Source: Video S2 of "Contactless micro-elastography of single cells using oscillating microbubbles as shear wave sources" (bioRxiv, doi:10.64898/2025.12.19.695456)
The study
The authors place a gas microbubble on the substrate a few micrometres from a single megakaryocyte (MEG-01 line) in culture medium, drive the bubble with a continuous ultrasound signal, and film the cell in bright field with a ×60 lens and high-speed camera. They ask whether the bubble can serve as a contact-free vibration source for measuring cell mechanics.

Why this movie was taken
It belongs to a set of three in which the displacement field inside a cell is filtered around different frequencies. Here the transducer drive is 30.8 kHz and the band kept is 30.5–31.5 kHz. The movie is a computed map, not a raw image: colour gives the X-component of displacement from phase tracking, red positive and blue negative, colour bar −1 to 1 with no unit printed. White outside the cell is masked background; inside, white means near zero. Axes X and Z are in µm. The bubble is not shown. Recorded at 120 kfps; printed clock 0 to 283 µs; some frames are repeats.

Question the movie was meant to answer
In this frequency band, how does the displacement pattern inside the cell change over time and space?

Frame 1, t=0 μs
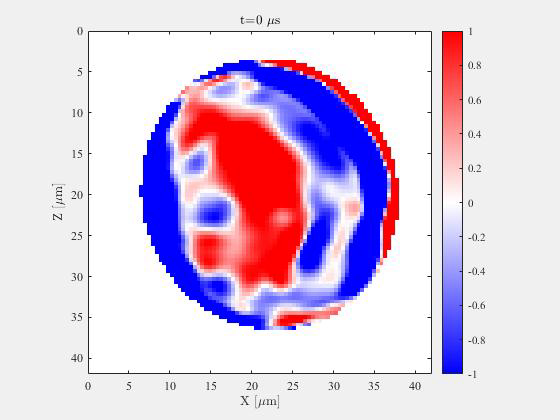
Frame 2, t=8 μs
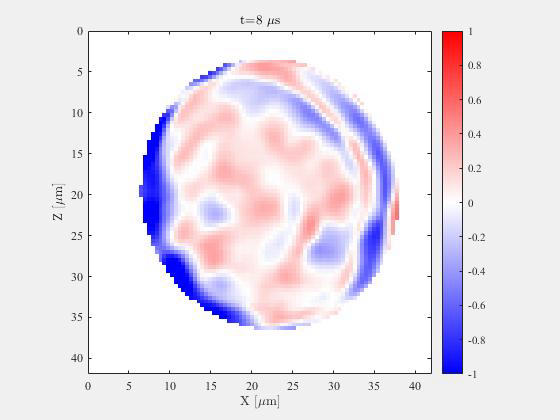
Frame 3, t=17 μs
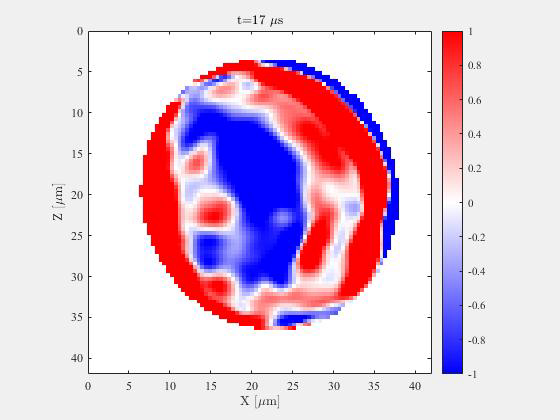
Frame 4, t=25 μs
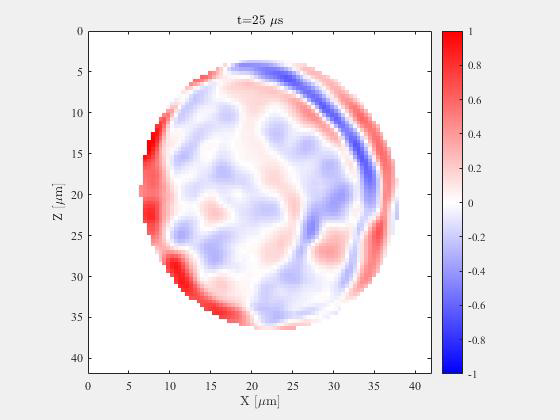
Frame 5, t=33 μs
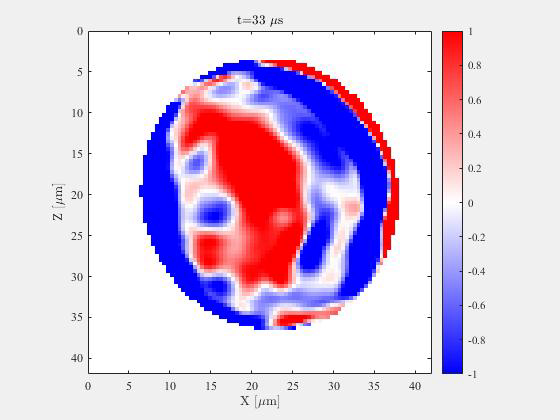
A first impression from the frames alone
Opposite edges move in opposite X directions, as in breathing or focus oscillation, not side-to-side shaking. Seen: at positive extremes (frames 1, 5, 9, 13) the outermost rim is negative on the low-X half and positive along much of the high-X half. It changes sign near X≈20 µm at the top and X≈22–23 µm at the bottom, close to the middle of the cell. Negative extremes invert this. The low-X margin is a crescent, widest where the edge faces along X. The lower high-X edge, about Z = 29–34 µm, lacks a clear opposite strip, so the match is incomplete. Inference: this is the sign pattern expected for the X-component of radial motion. Rigid translation would give one sign all round. The high-X strip may therefore be part of a whole-outline motion and not just a local tracking error. The cell could be widening and narrowing, or a focus or brightness oscillation could make diffraction fringes expand and contract. The curved band inside the high-X edge follows the outline, as fringes could.

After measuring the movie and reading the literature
Opposite cell-edge motion: perhaps a focus effect
In the motion map of one cell shaken by a nearby bubble, only the thin outer rim seems to move in opposite directions on its two sides, while just inside it both sides move together; this does not look like a cell widening and narrowing as a whole, and may be sideways motion plus a flickering, defocused outline, which could not be tested directly.

What could not be tested comes first. Only colour maps of X displacement of one cell are supplied; there is no raw fast movie, Z-component, focal series or bead control. The pattern below is measured; its cause is inferred.

A megakaryocyte beside a pulsating gas bubble should be carried back and forth by the surrounding liquid. The first reader noticed that in the 30.8 kHz map the two outer edges move in opposite X directions, and suggested breathing or focus oscillation rather than side-to-side shaking.

The sign pattern is there. In the outermost 1.1 µm the two sides are opposed in 85 of 86 usable frames. It is weakest at the lower high-X edge, as the reader said. It also appears in the 15 and 45 kHz bands (45/55 and 51/51), but these are the same cell and apparently the same recording.

The pattern is only skin-deep. Between 2 and 4 µm inside the edge the two sides move together in 89 of 89 usable frames; this also holds at 15 kHz (71/71) but not at 45 kHz (31/63). The high-X strip is 1-1.7 µm thick, against a 4-5 µm crescent opposite. Across the cell, 62% of the power has the symmetry of a shared motion, although the core runs opposite to the inner edge zones. So "not side-to-side" does not hold for the cell as a whole.

Could the cell breathe? Compression would change its radius by only tens of picometres (my estimate from bubble data), and uniform widening should continue inwards. On synthetic cells, with a simplified version of the paper's Hilbert phase tracker in two forms, translation alone never gave opposed outer edges; breathing alone always did, but never with agreeing inner zones. Translation plus a large focus change gave both in 100% and 63% of textures, a moderate one in 42% and 7%, a small one never. Translation plus equal widening gave 23% and 0%. None of these mixtures included the reversed core.

The paper's figures are compatible: the raw image shows a dark outline ring, and the overlay ends near it. Displacement comes from Hilbert image phase, which in my simulation confuses focus change with outward motion. The same rim is plotted in Fig. 2D but not discussed.

The observation stands. I favour the focus half of the interpretation at about 50%; whole-cell breathing is not supported. Practical lesson for this recording: check the outer 1-2 µm against brightness before using it. The stated cell size also differs between figures and movie (about 11 to 32 µm), which matters for any speed in m/s.

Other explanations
1. Whole-outline breathing (first reader), about 8%. For: outer sign pattern; odd share 0.80 in the outer rim. Against: it predicts opposite sides a few µm inside, seen in 0/89 frames; breathing alone, with or without core shift, gives both features in 0/60. Volume breathing is negligible on my estimate: a bubble near-field pressure of about 9 kPa (from R0 = 117 µm and 2 µm amplitude) over a water-like 2.2 GPa changes the radius by some 10-20 picometres. This does not exclude shape change at constant volume.
2. Translation plus real in-plane widening from non-uniform bubble flow, about 15%. For: an equal widening amplitude matches in 23% (AC) and 0% (DC). Against: half or double amplitude gives 0%; source-flow geometry gives an end-to-end difference of only about 20% of the translation (my estimate).
3. Translation plus ring contrast change or fringe shift without defocus, about 12%. Best matches 33%/0% and 33%/20%. Close kin of the favoured reading.
4. Tracker or mask-edge error without any focus change, about 10%. Simulated Z translation gives opposite outer sides at chance, 47-53%.
5. Real opposed motion of a thin cortical or membrane layer, about 5%. Against: near-full sign reversal over about 1 µm, and absence in the lower-right rim. Not excluded without raw images.
6. Noise or compression: unlikely, given 85/86 frame consistency.
7. Rigid X shaking alone: gives the outer pattern in 0/60 simulations, but fits the inner zone.

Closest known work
Nearest opened: PMC10565720 (passages): cell strain beside an oscillating microbubble by image correlation at 5 million fps. Same: bubble-driven oscillating cell deformation seen optically, with grey level oscillating in the cell at the drive frequency. Differs: 1 MHz; no opposite-rim or focus test in the passages read.
PMC10051271 (passages): out-of-focus displacement degrades in-plane microscope tracking. Same: the general artefact. Differs: positioning stage and template matching, no cells, no rim polarity.
PMC13690292 (passages): kilohertz optical microelastography of spheroids by optical flow. Same: method family. Differs: samples of 237 µm and larger; geometric artefacts discussed, not rim sign.
PMC5038340 (abstract opening only): bubble at 17-20 kHz making surface waves on gel.
PMC5798341 (my reading of the id for the 2018 optical microelastography paper) was not in the open collection, so not checked.
Left as new: only the descriptive point that, in this one cell, the rim sign reverses within about 1-2 µm of the edge.

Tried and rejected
Angular models of the outer rim: uniform R2 0.04, cos 0.34, sin(2theta) 0.01: radial-like but noisy. At 2.1-4.1 µm uniform gives 0.49 and cos only 0.13, with the cosine reversed. Brightness offset or gain change alone: both features in 5-35%. Ring contrast change alone 0-3%, fringe shift alone 0%, translation with core lag 0%. Measurements against my reading: inner zone not same-sign at 45 kHz (31/63); odd share in the deep interior 0.48 and 0.59 at 15 and 45 kHz; small focus changes do not reproduce the pattern, and the nominal one does so in only 42%/7%. Raw edge tracking not possible. Literature searches found no report of this rim polarity in optical cell elastography, but cover only open titles and abstracts.

